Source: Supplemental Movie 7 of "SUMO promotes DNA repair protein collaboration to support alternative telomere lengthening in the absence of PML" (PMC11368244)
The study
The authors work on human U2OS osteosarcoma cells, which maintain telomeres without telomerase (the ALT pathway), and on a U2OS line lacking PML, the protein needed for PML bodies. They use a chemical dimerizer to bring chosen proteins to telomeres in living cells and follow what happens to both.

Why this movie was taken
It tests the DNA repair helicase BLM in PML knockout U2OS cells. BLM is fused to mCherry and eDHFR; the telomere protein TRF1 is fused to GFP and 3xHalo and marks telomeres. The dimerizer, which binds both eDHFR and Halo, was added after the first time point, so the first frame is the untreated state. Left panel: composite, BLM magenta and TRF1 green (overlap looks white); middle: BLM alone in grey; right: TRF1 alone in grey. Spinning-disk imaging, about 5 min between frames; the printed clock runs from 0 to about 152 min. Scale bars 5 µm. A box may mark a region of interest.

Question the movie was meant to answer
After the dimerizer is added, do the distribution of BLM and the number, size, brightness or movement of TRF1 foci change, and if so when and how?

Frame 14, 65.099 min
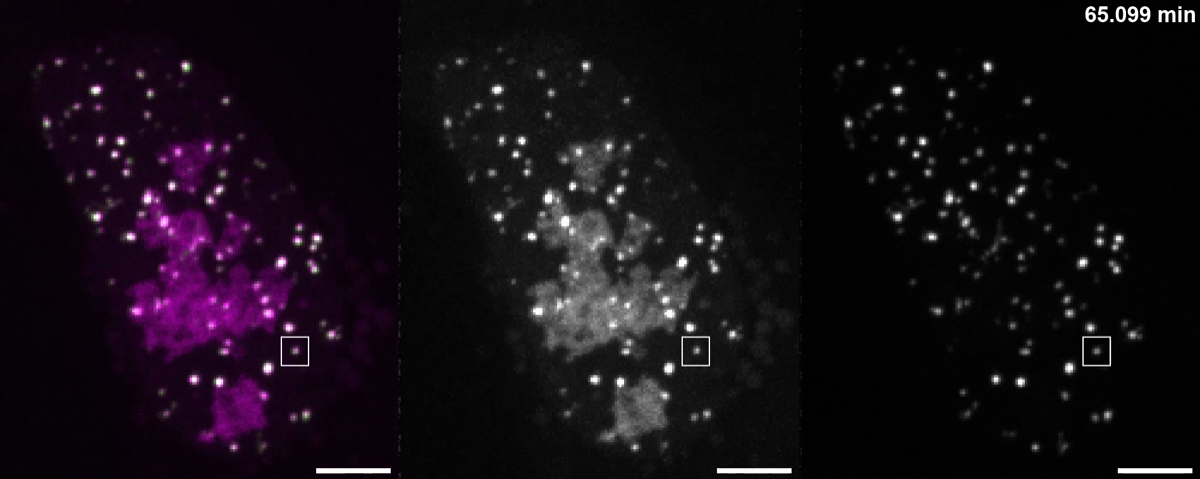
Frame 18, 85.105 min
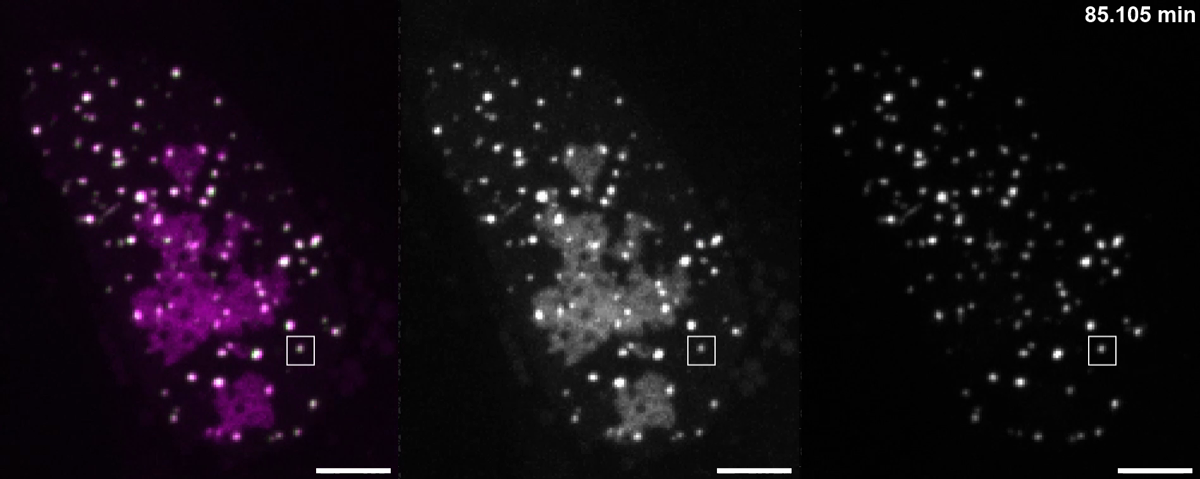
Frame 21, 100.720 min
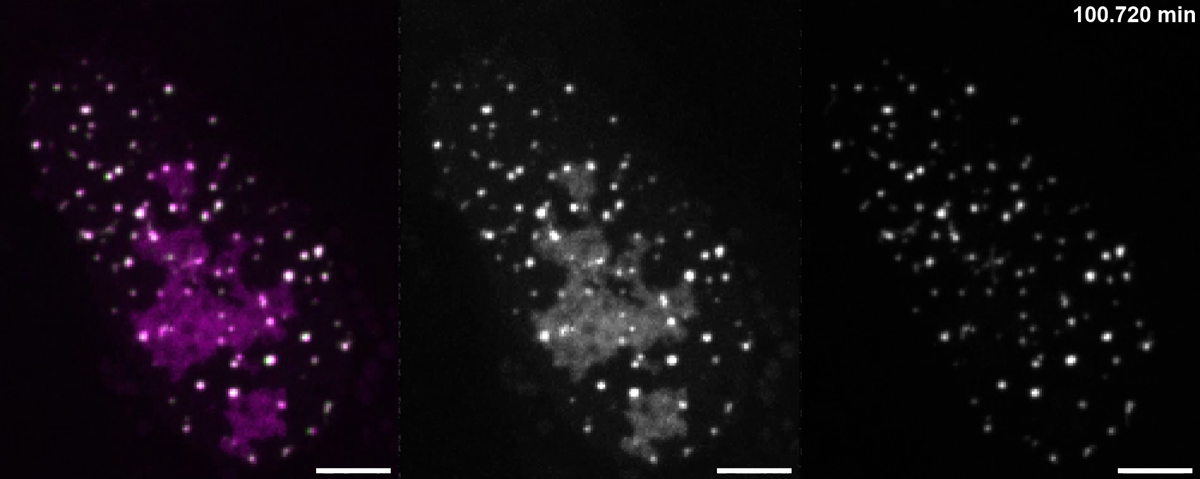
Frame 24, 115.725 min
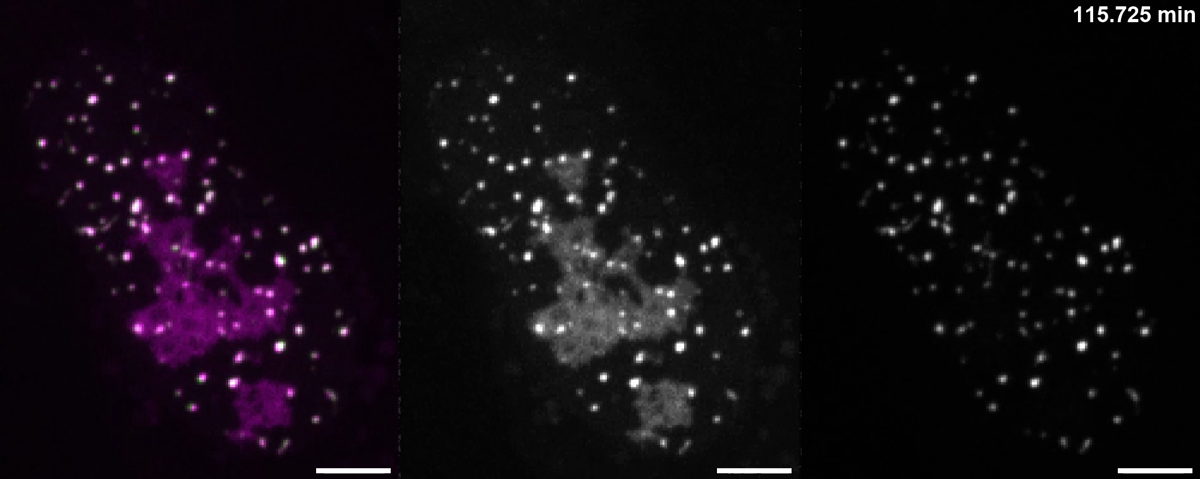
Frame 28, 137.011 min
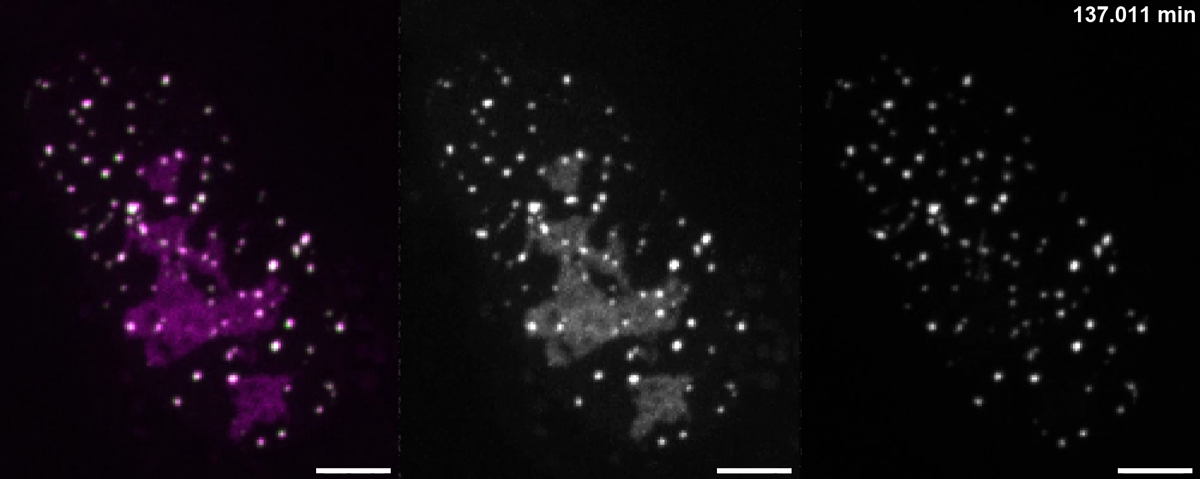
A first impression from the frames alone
A telomeric fibre about 2 µm long persists for about an hour, then becomes a row of BLM-positive beads. Seen: a thin TRF1 fibre beside a bright telomere is visible from about 55 min, clearly carries BLM by 85 min, lengthens and bends around 90-105 min, and becomes a row of beads by 120-137 min that shortens by the end. Inference: the beading may be condensation of BLM and TRF1 on stretched DNA, similar to a liquid film breaking up along a fibre, or breakage into telomeric fragments. Such a fibre outside mitosis is unexplained by the background.

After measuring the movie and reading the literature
One telomere thread later looks like two beads
In one cancer-cell nucleus, a thread of telomere protein about 2 micrometres long that also carried the added repair helicase BLM later looked like two beads, but this was seen once, thread-like telomere signals were already visible around the time BLM arrived, and neither unbroken DNA nor a role for BLM was tested.

What cannot be tested comes first: these files hold no raw z slices, no DNA label, and no view of the same cell without dimerizer. Continuous DNA and any role of BLM are therefore untested. The claim concerns one event in one nucleus.

Seen: at the left nuclear edge, beside a bright telomere, TRF1 forms a thin line in frames 17-20, 1.7-2.1 µm long by hand-marked ends. BLM follows it, with a lag of one displayed pixel or less in 20 of 21 frames and correlation of 0.68 or more in 19 of 21; the longest line, frame 19, gives only 0.30. A shorter line is present from frame 11, but tilt and summed TRF1 change between frames 17 and 18, so it may not be the same object throughout.

Later there are two peaks, not a row: both channels in 6 of the 7 frames 25-31 with the fitted line, but only frames 26-28 with both methods. TRF1 spacing runs 0.71, 0.88, 1.02, 0.94, 0.68, 0.81, 0.71 µm, so the beads do not steadily approach. Summed TRF1 varies between 718 and 1075 in frames 18-31, which neither shows conservation nor excludes breakage.

BLM is on the line by 50 min, not 85. The fibre's BLM/TRF1 ratio is below the compact-telomere median in 8 of 8 compared frames and inside the interquartile range in 6, so nothing points to special BLM loading. Thread-like TRF1 signals are visible at frame 2, when BLM loading is only 0.15; frame 1 shows them too but is smeared. The central fibre becomes cross-shaped instead of beading, so 1 of 2 fibres beads.

My best reading, about 50%, is extended telomeric chromatin coated through the dimerizer, whose coat later lies in two thicker parts. A chance row of small telomeres in a projected stack remains a strong rival at about 35%. Liquid-like break-up is a sub-case with little support.

No matching case was seen in 3 other TRF1 dimerizer movies, by eye on sampled frames; both automatic counts failed validation. The paper describes round, fusing foci and plots intensity and number; Fig. S8 and its legend were opened and show no described fibre. The nearest paper I opened reports plastic, ovoid telomere shapes in fixed cells. What is left as new is one unexplained time course: a lead, not a result.

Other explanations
1. Two or three separate small telomeres in a row in a projected z stack: about 35%. For: the end state is two round spots; crowded field; a nearby spot crosses at frame 20; fluctuating summed TRF1. Against: continuous line in frames 17-20 in both channels; trough not at background. Test needed: raw z slices; not available.

2. Motion of a telomere during the z series: about 5% for frames 17-31, higher for frame 1. For: smeared foci at frame 1 of Movies 6 and 7. Against: similar shape over consecutive frames and small channel lag; channel order per slice is unknown.

3. Breakage or separation into fragments: about 5%. Neither supported nor excluded: summed TRF1 fluctuates and spacing rises then falls.

4. Liquid-like (Rayleigh-Plateau) break-up of a BLM/TRF1 coat: a sub-case of the best explanation, about 8% overall. For: the paper reports fusion of BLM foci. Against: two beads give no wavelength; early fibre signals already look lumpy; 1 of 2 fibres; BLM not specifically enriched on the fibre. Remaining about 5%: something else.

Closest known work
Nearest opened: PMC5393052 (passages): STORM of human telomeres, ovoid with considerable shape plasticity. Same: telomere shape varies. Differs: fixed HeLa telomeres, no time course, no BLM; no micron-long fibre in the passages read. What would be left as new is only the time course: one TRF1-BLM line, later two beads, in a live ALT nucleus.

PMC8988007 (keyword passages; abstract): shelterin condensates on telomeric DNA, tethering limits coalescence; no fibre-to-bead passage in what I read.

Not opened, abstracts only: PMC7826288 (TRF1 compacts and decompacts a single telomere in tweezers); PMC9271091 and PMC12725741 (protein-DNA co-condensation); PMC4490368 (liquid break-up on a fibre, physics); PMC6226235 (BLM on mitotic ultrafine bridges).

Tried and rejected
A region-property count of thin TRF1 objects gave 0-2 per frame and missed fibres visible by eye: discarded. A Hessian ridge count found the fibre in frame 19 but also the drawn boxes, and missed the central fibre in frame 9: not used to compare movies. The first profile method shortened the fibre and showed two TRF1 peaks only in frames 26-28; the fitted centre line gave more, so bead detection partly depends on method. Rejected: 'row of beads', BLM first clear at 85 min, unusual BLM loading, and (from my own first draft) constant summed TRF1 and beads steadily drawing together.

